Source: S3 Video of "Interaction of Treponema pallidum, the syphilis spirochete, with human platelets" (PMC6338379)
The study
The authors mix live Treponema pallidum subsp. pallidum, the syphilis spirochete, extracted from infected rabbit testes, with fresh platelets from healthy human donors. They use darkfield video microscopy and flow cytometry to study how the two behave together.

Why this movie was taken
It is one of a collection of live recordings used to examine treponemes alongside platelets in different activation states. Single panel, unstained: there is no fluorescent marker, and brightness is scattered light. The paper describes inactive platelets as disks, early activated ones as having pseudopod buds, activated spheroid ones as having extended pseudopods, and fully activated ones as enlarged, very thin and spread. Some platelets adhere to the glass. Viable treponemes may rotate, flex, bend and move forward or backward. Platelets can also release microparticles. Magnification 1000x; the printed scale bar is 10.04 µm. No clock is printed; the frame interval and the co-incubation time for this movie are not stated.

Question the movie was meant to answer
Do treponemes and platelets make contact, and if so, does this depend on the platelet's activation state?

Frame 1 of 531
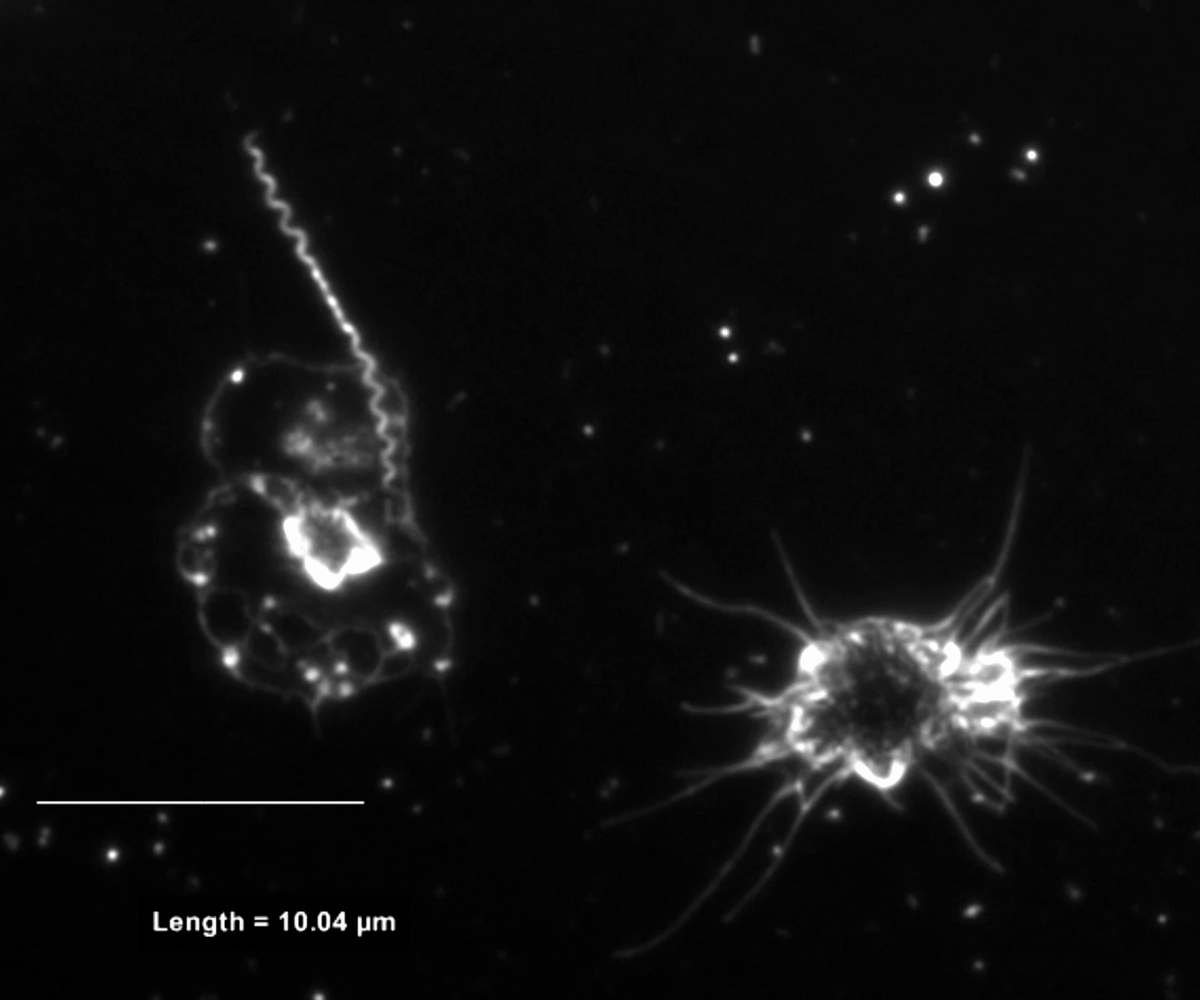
Platelets in two advanced stages of activation share this field with one syphilis spirochete, which already overlaps the more spread of them. Activated platelets rebuild their actin cytoskeleton: the disk rounds up, extends thin pseudopods, then flattens into a sheet, while granules gather centrally and are secreted. *Treponema pallidum* moves by a different machine, periplasmic flagella that rotate between its two membranes and turn or bend the whole helical cell.

The pair of lobes beside the treponeme looks fully activated, probably two adjoining platelets: their lamellae are so thin that only the edges scatter light, around a strongly scattering centre that is probably condensed granules and cytoskeleton. Rounded compartments near the margin may be vacuoles or folds of membrane. The other platelet, possibly a small aggregate, matches the activated spheroid stage, with a dense body and many long pseudopods.

The treponeme, roughly 11–12 µm long, keeps regular coils. One end lies over the spread platelet's margin and the other projects into the medium, as expected if it were held by one end, but a single projection cannot separate binding from overlap. Its movement will test this and show whether it is alive. The free particles could be platelet microparticles or debris from the testis extract.

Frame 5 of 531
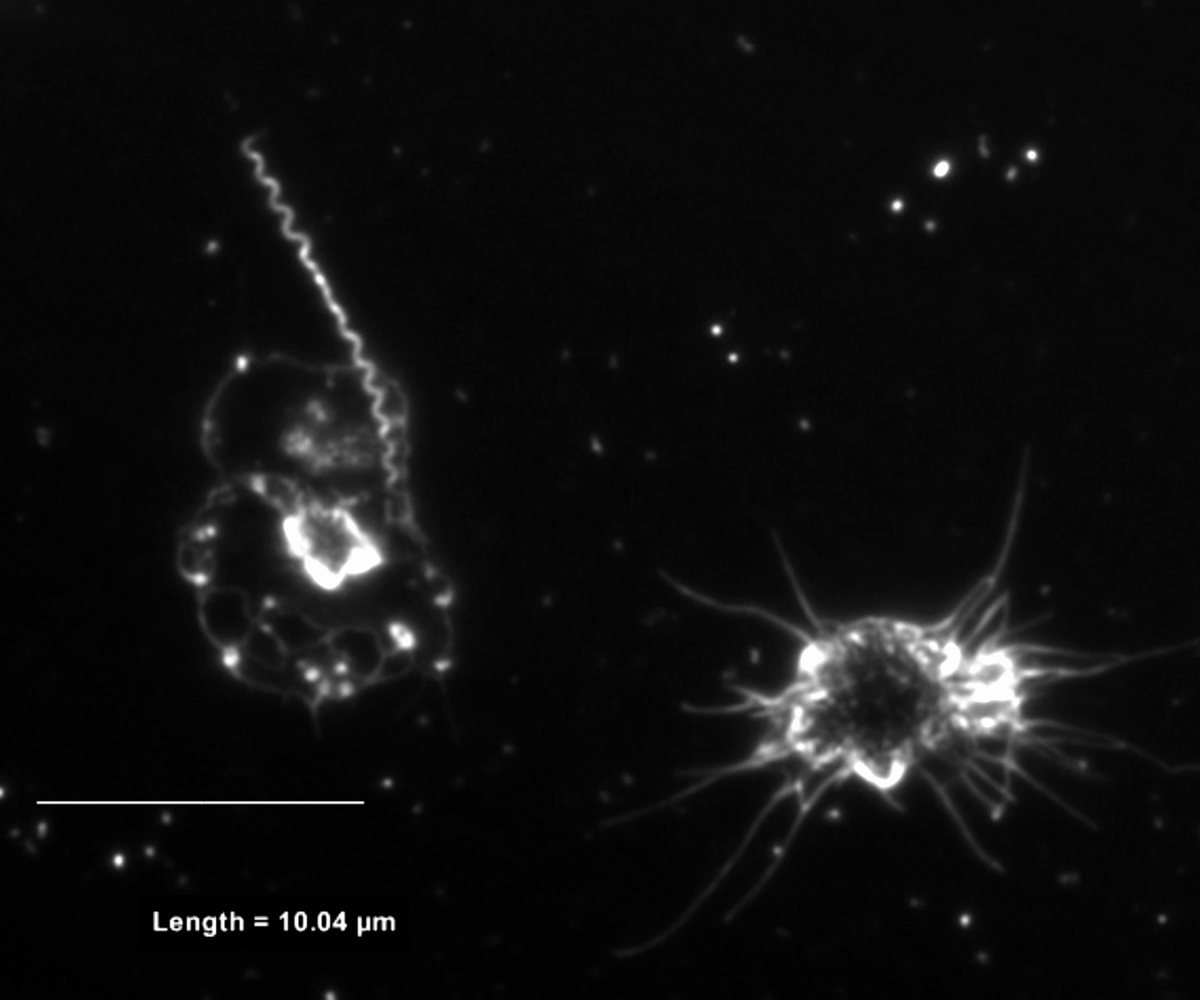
The platelets hold their shape over these few frames. The long pseudopods of the spheroid platelet keep their courses and tips, and the spread platelet's lamella and marginal compartments stay in place, as expected for cells braced by an actin cytoskeleton and probably stuck to the glass. Remodelling is either finished or too slow to show yet.

The treponeme also stays put, with one end still over the spread platelet. Its coils and free tip shift by only a fraction of a micrometre, which could be slight flagellar rotation or passive thermal motion, so viability and attachment remain open.

Small free particles in the medium step in unrelated directions, the mark of Brownian motion rather than flow. Some barely move and are probably stuck to the glass. A bright granule on the upper lobe's edge shifts about 0.4 µm while the edge itself stays still, so it is probably a loosely tethered particle or microparticle, not part of a rigid margin.

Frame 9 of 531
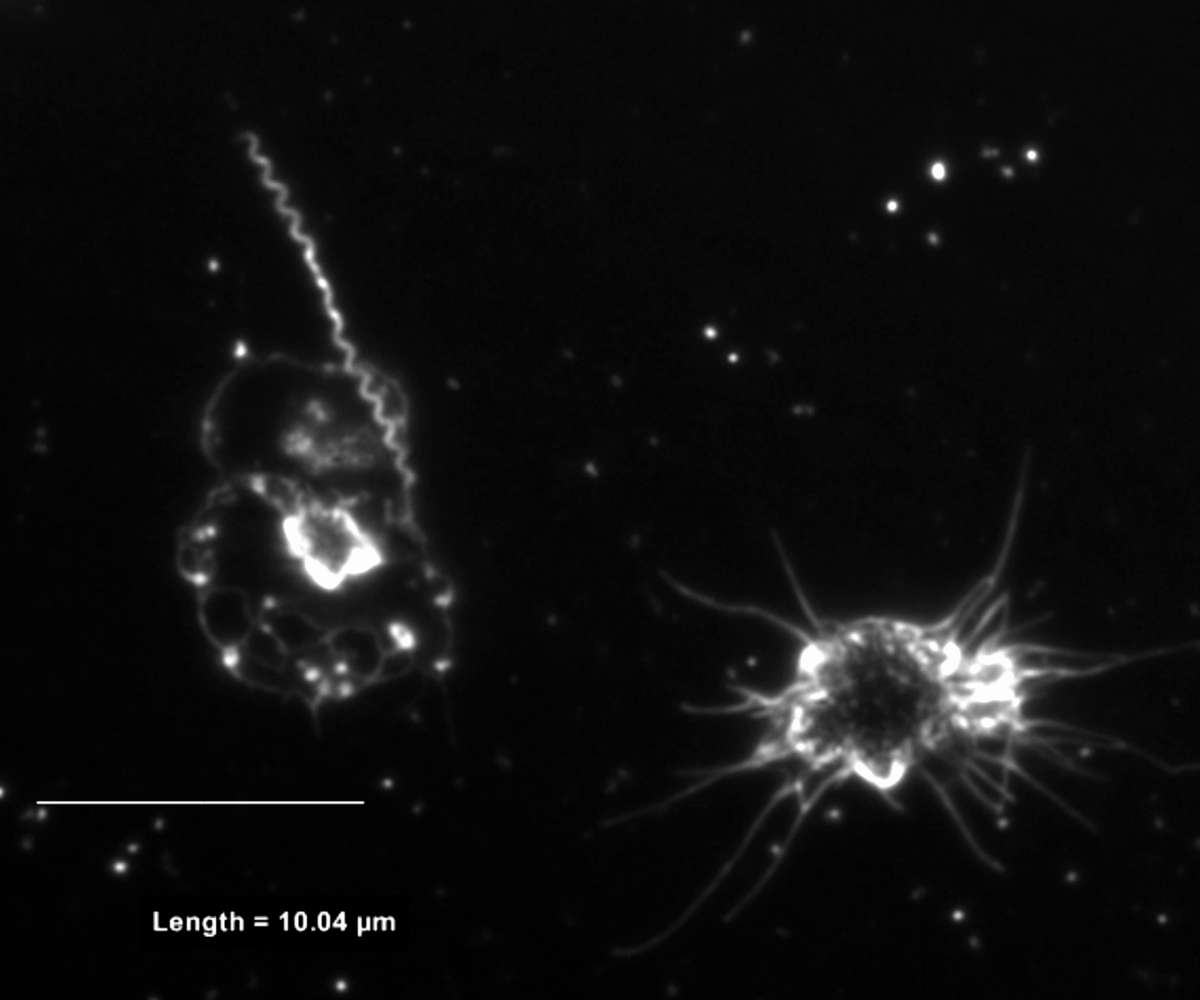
The treponeme is now flexing, and the part lying over the spread platelet moves most. That end swings about 0.6 µm toward the platelet's lateral margin, while the body just outside the upper lobe shifts slightly the opposite way and the far tip barely moves. A rigid rod pivoting would have carried the far tip along, so the cell has bent, probably because its periplasmic flagella are turning against the cell cylinder. That favours a live spirochete, though a single small bend could still be partly thermal.

The end over the platelet is therefore not fixed at the point where it lay, which weakens my earlier picture of a cell held rigidly there. It may slide across the lamella, be tethered elsewhere along its length, or lie above it without binding. The lamella shows no visible pull as the end moves, and the spheroid platelet's pseudopods remain unchanged.

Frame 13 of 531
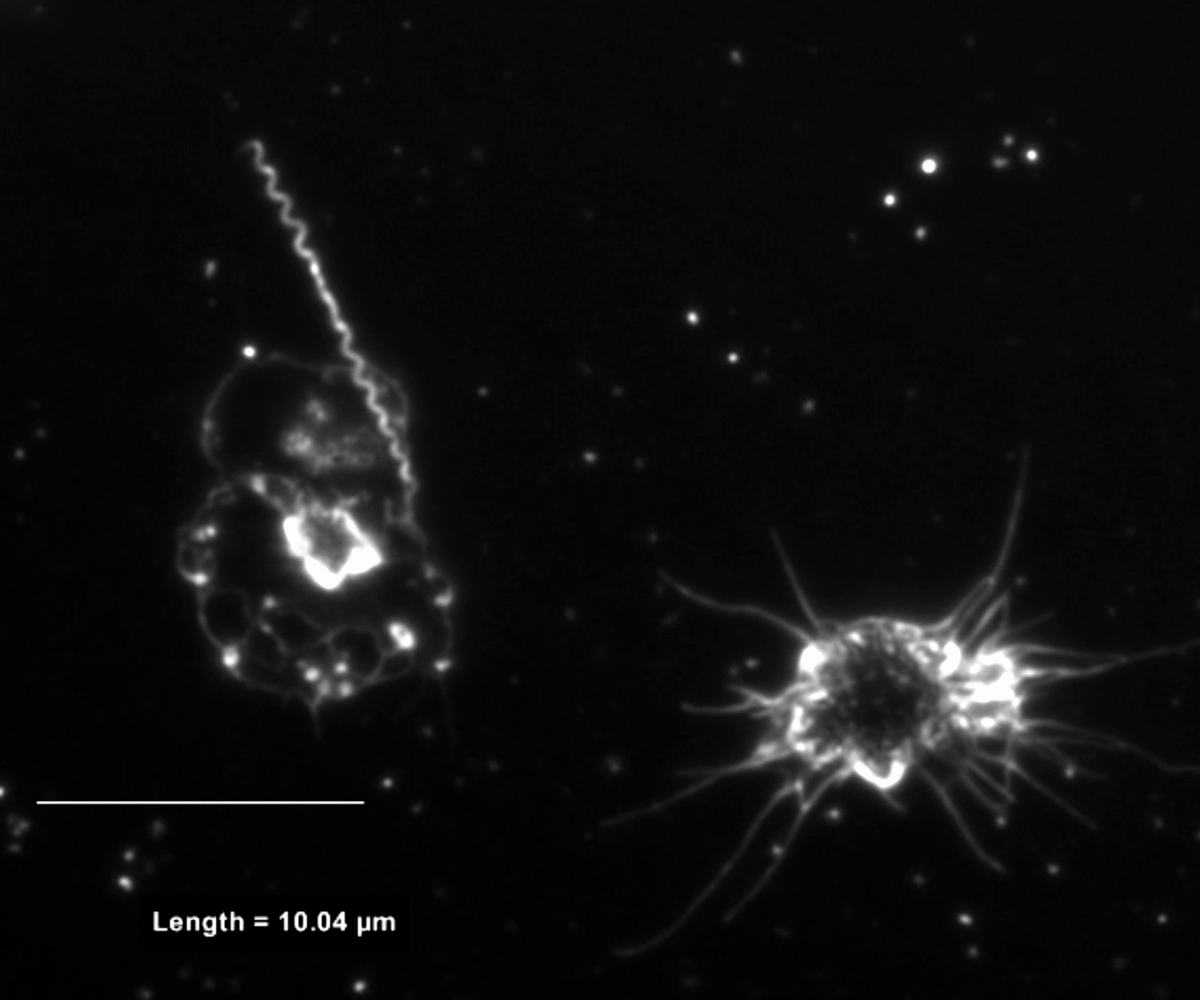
The treponeme keeps turning although its outline barely shifts. Its coil crests advance by about a third of a pitch, roughly 0.3 µm, from the free tip toward the platelet, while the end over the spread platelet stays beside the lateral margin it had swung to. The curved free tip changes its profile at the same time, so its apparent 0.3 µm retreat is better explained by rolling about the long axis, or by a wave passing along the body, than by swimming. Either would be expected if periplasmic flagella turn against the cell cylinder. The cell has therefore not paused, and the still end need not be a tether near the groove between the two lobes.

The coils look shallow midway along the cell and deep toward both ends. The shallow stretch stays in place as the crests advance, so it is probably a property of the body there, not just the angle of view.

Neither platelet remodels, so the turning neither drags the lamella nor provokes visible new pseudopods. The granule on the upper lobe jiggles about the same site, supporting a loose tether, while free particles nearby wander up to 0.7 µm by Brownian motion.

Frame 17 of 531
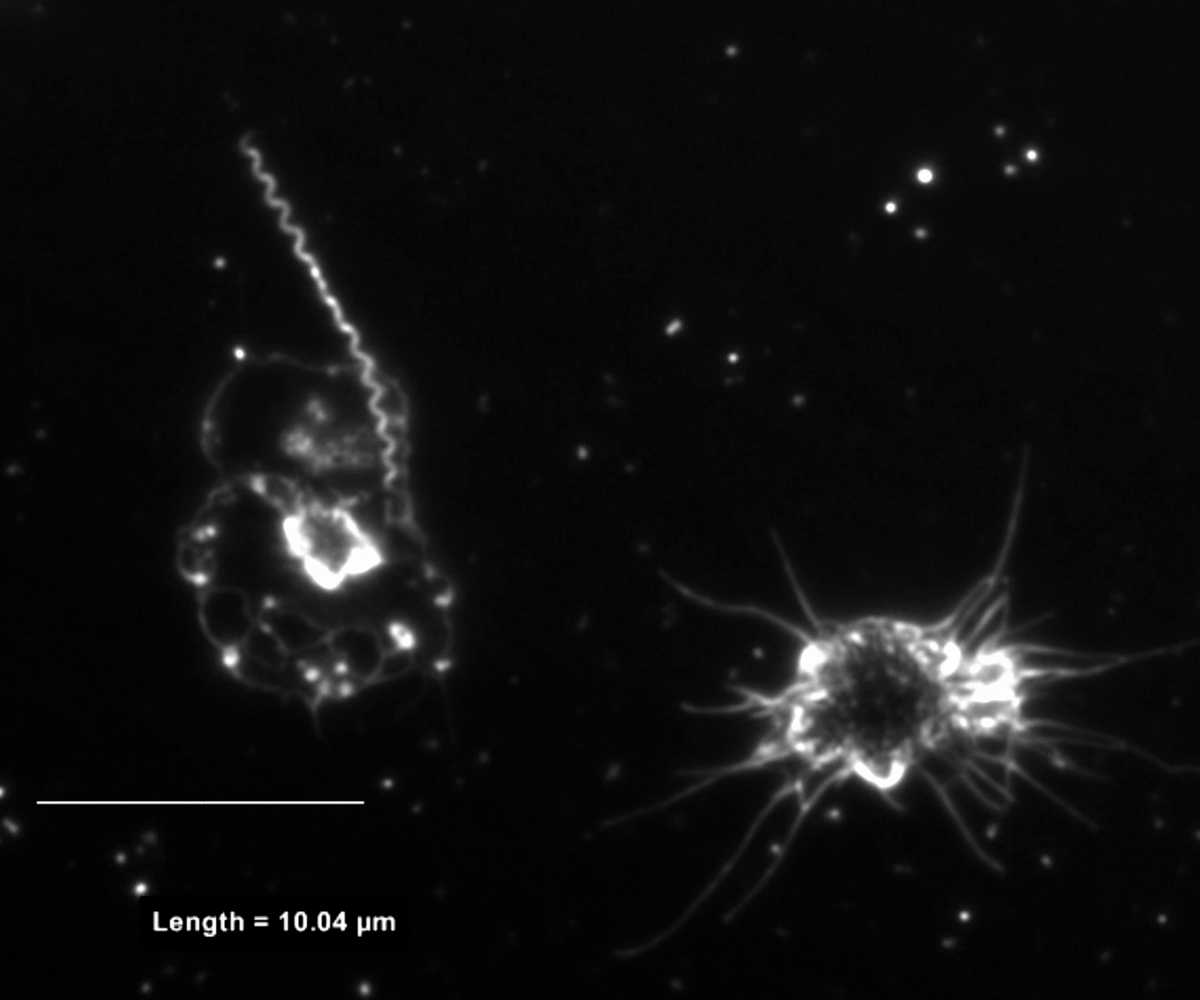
The treponeme completes about one turn since the movie began. Its coil crests have now advanced by nearly one full pitch, about 0.9 µm, toward the platelet, and the bend they started with has returned. The end over the spread platelet swings about 0.5 µm back toward the platelet's centre, while the body at the upper lobe's outer edge moves the opposite way and the free tip shifts about 0.3 µm. A bent cell rolling about its long axis would show this: the bend is carried round, so the body looks straight and then bent once per turn. Crests that keep moving one way fit flagellar drive better than thermal bending, which has no preferred direction, and favour a live cell. There is no clear net travel.

The end leaves the groove without stretching the platelet margin, and the thin strand there stays behind, so it belongs to the platelet. This weakens my suggestion of a tether near the groove. If the spirochete is attached, the contact is probably farther up; simple overlap remains possible.

Neither platelet remodels. One free particle now appears as a tumbling doublet, probably two joined particles or one elongated one turning by Brownian motion.

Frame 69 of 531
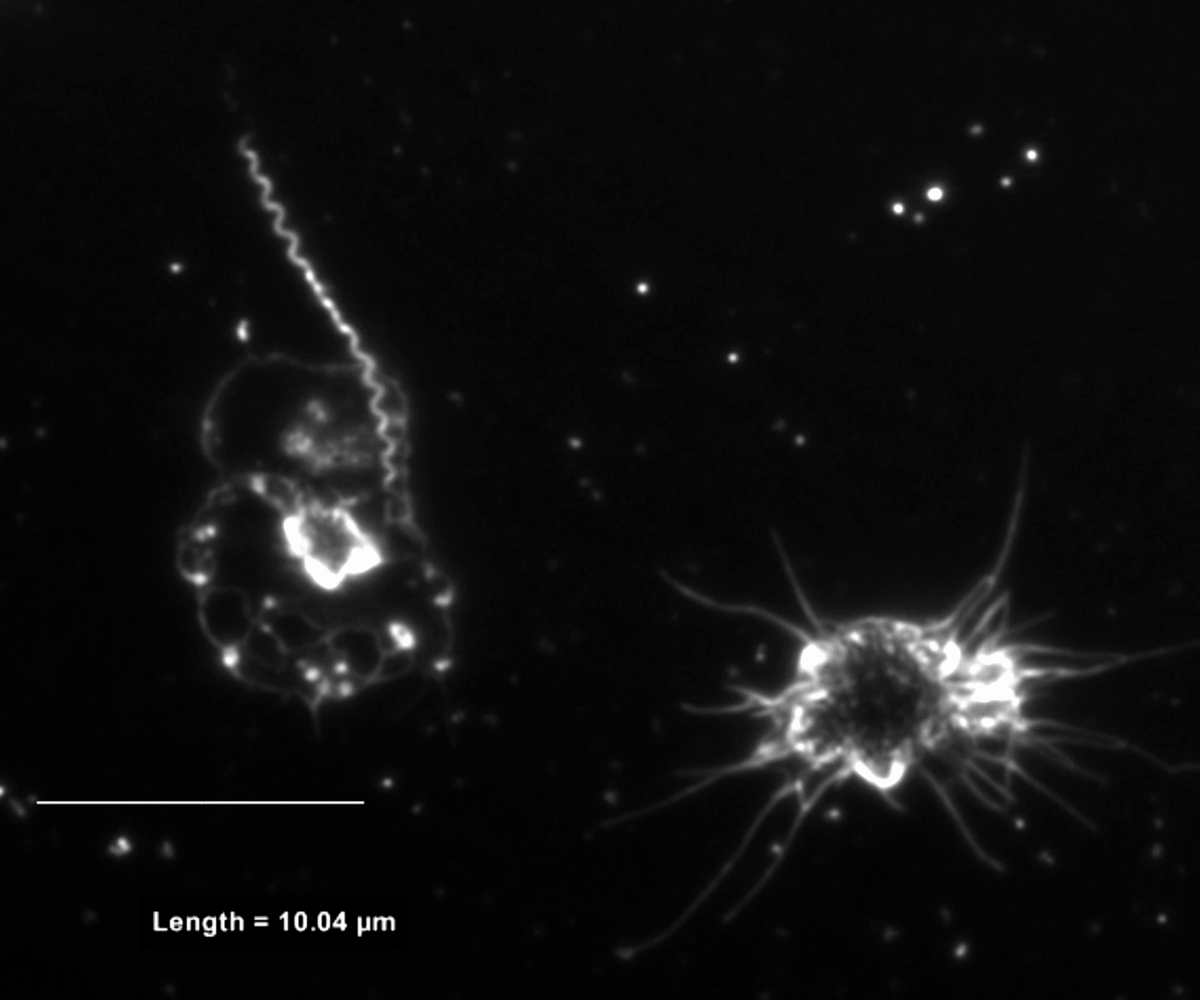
The treponeme turns continuously while holding its station on the spread platelet. Over these 52 frames its coil crests advance about three pitches, always from the free tip toward the platelet, and its end over the lamella swings out to the lateral margin and back three times, about 0.45 µm each way. One swing per turn, roughly every 17 frames, is what a bent cell rolling about its long axis would show. Sustained turning in one direction needs a motor, so this is good evidence of a live spirochete with working periplasmic flagella; spirochetes generally move by rolling or undulating the body in this way (PMC7225975).

Three turns carry the cell nowhere: both ends lie within about 0.2 µm of their places at frame 17. Restraint by the platelet or the glass beneath it is therefore more likely than a chance crossing, although a spirochete can also turn without advancing in thin medium, as *T. denticola* does without added polymer (PMC7225975).

Neither platelet advances its activation stage: the lamella, compartments and dense centre persist, and the spheroid platelet's pseudopods neither grow nor retract visibly. The granule at the upper lobe now lies about 0.7 µm outside the margin, which stays put. It is probably a particle or microparticle on a flexible tether, although it could be drifting free.

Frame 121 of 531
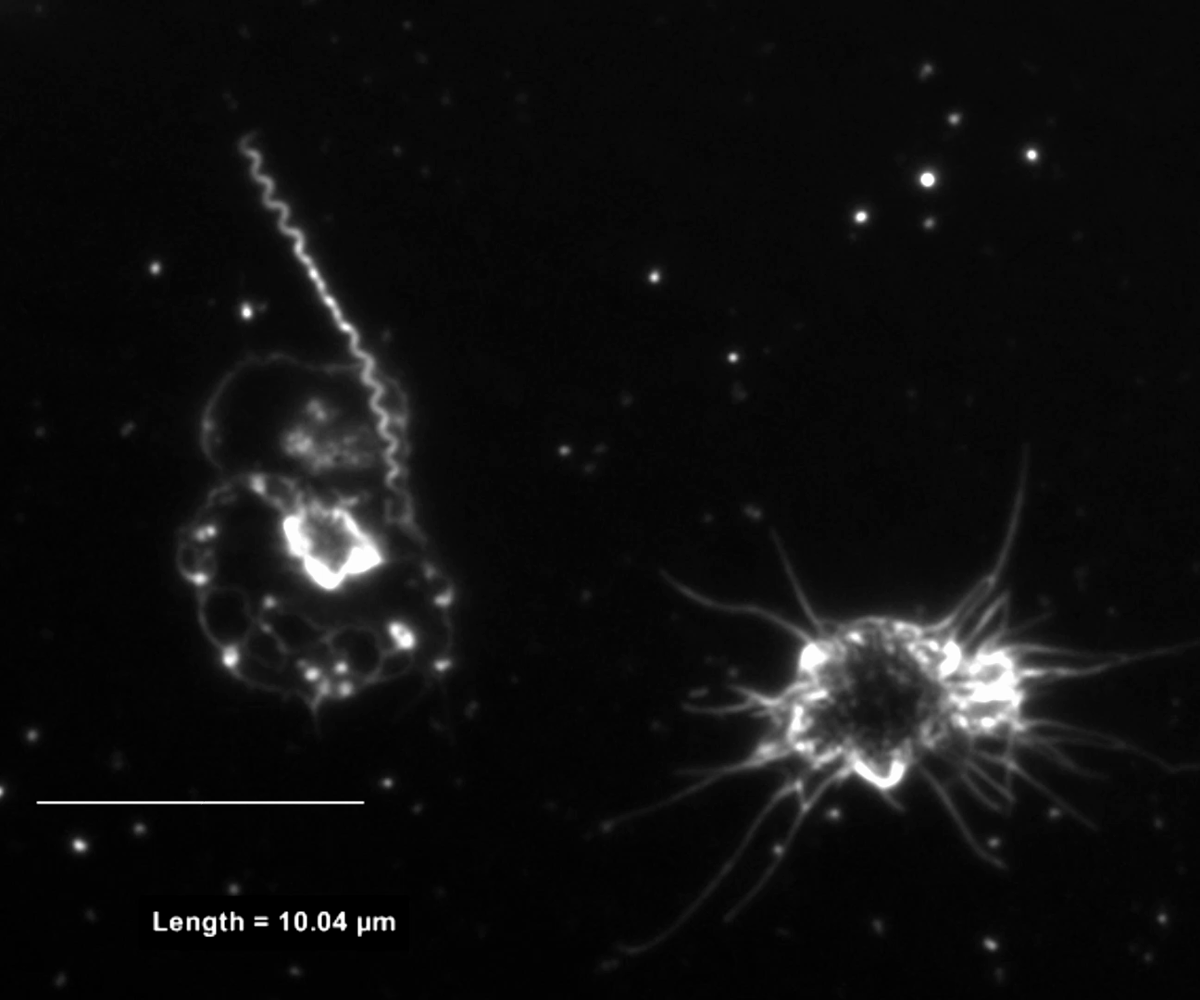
The treponeme makes about three more turns at the same station, neither leaving the spread platelet nor advancing across it. Its coil crests keep travelling from the free tip toward the platelet, and its end over the lamella swings about 0.45 µm toward the lateral margin and back once per turn, going out near frames 74, 92 and 109. The free tip's small curve flips from side to side at the same pace, so the whole cell is turning, not just the part over the platelet. An elastic body jostled against a tether would not keep to a steady beat of about 17 frames or move its crests in one direction only, so flagellar drive is by far the better reading and the cell is alive.

The lack of travel despite this drive makes restraint more likely, but the molecular basis of any contact cannot be seen, and a spirochete may also turn in place in thin medium.

Neither platelet remodels, so several turns of the spirochete have not visibly pushed either one into a new activation stage. The particle taken for a tethered granule now lies about 1.4 µm from the upper lobe, with its margin unmoved; my tether reading now looks doubtful, and free diffusion is likelier.

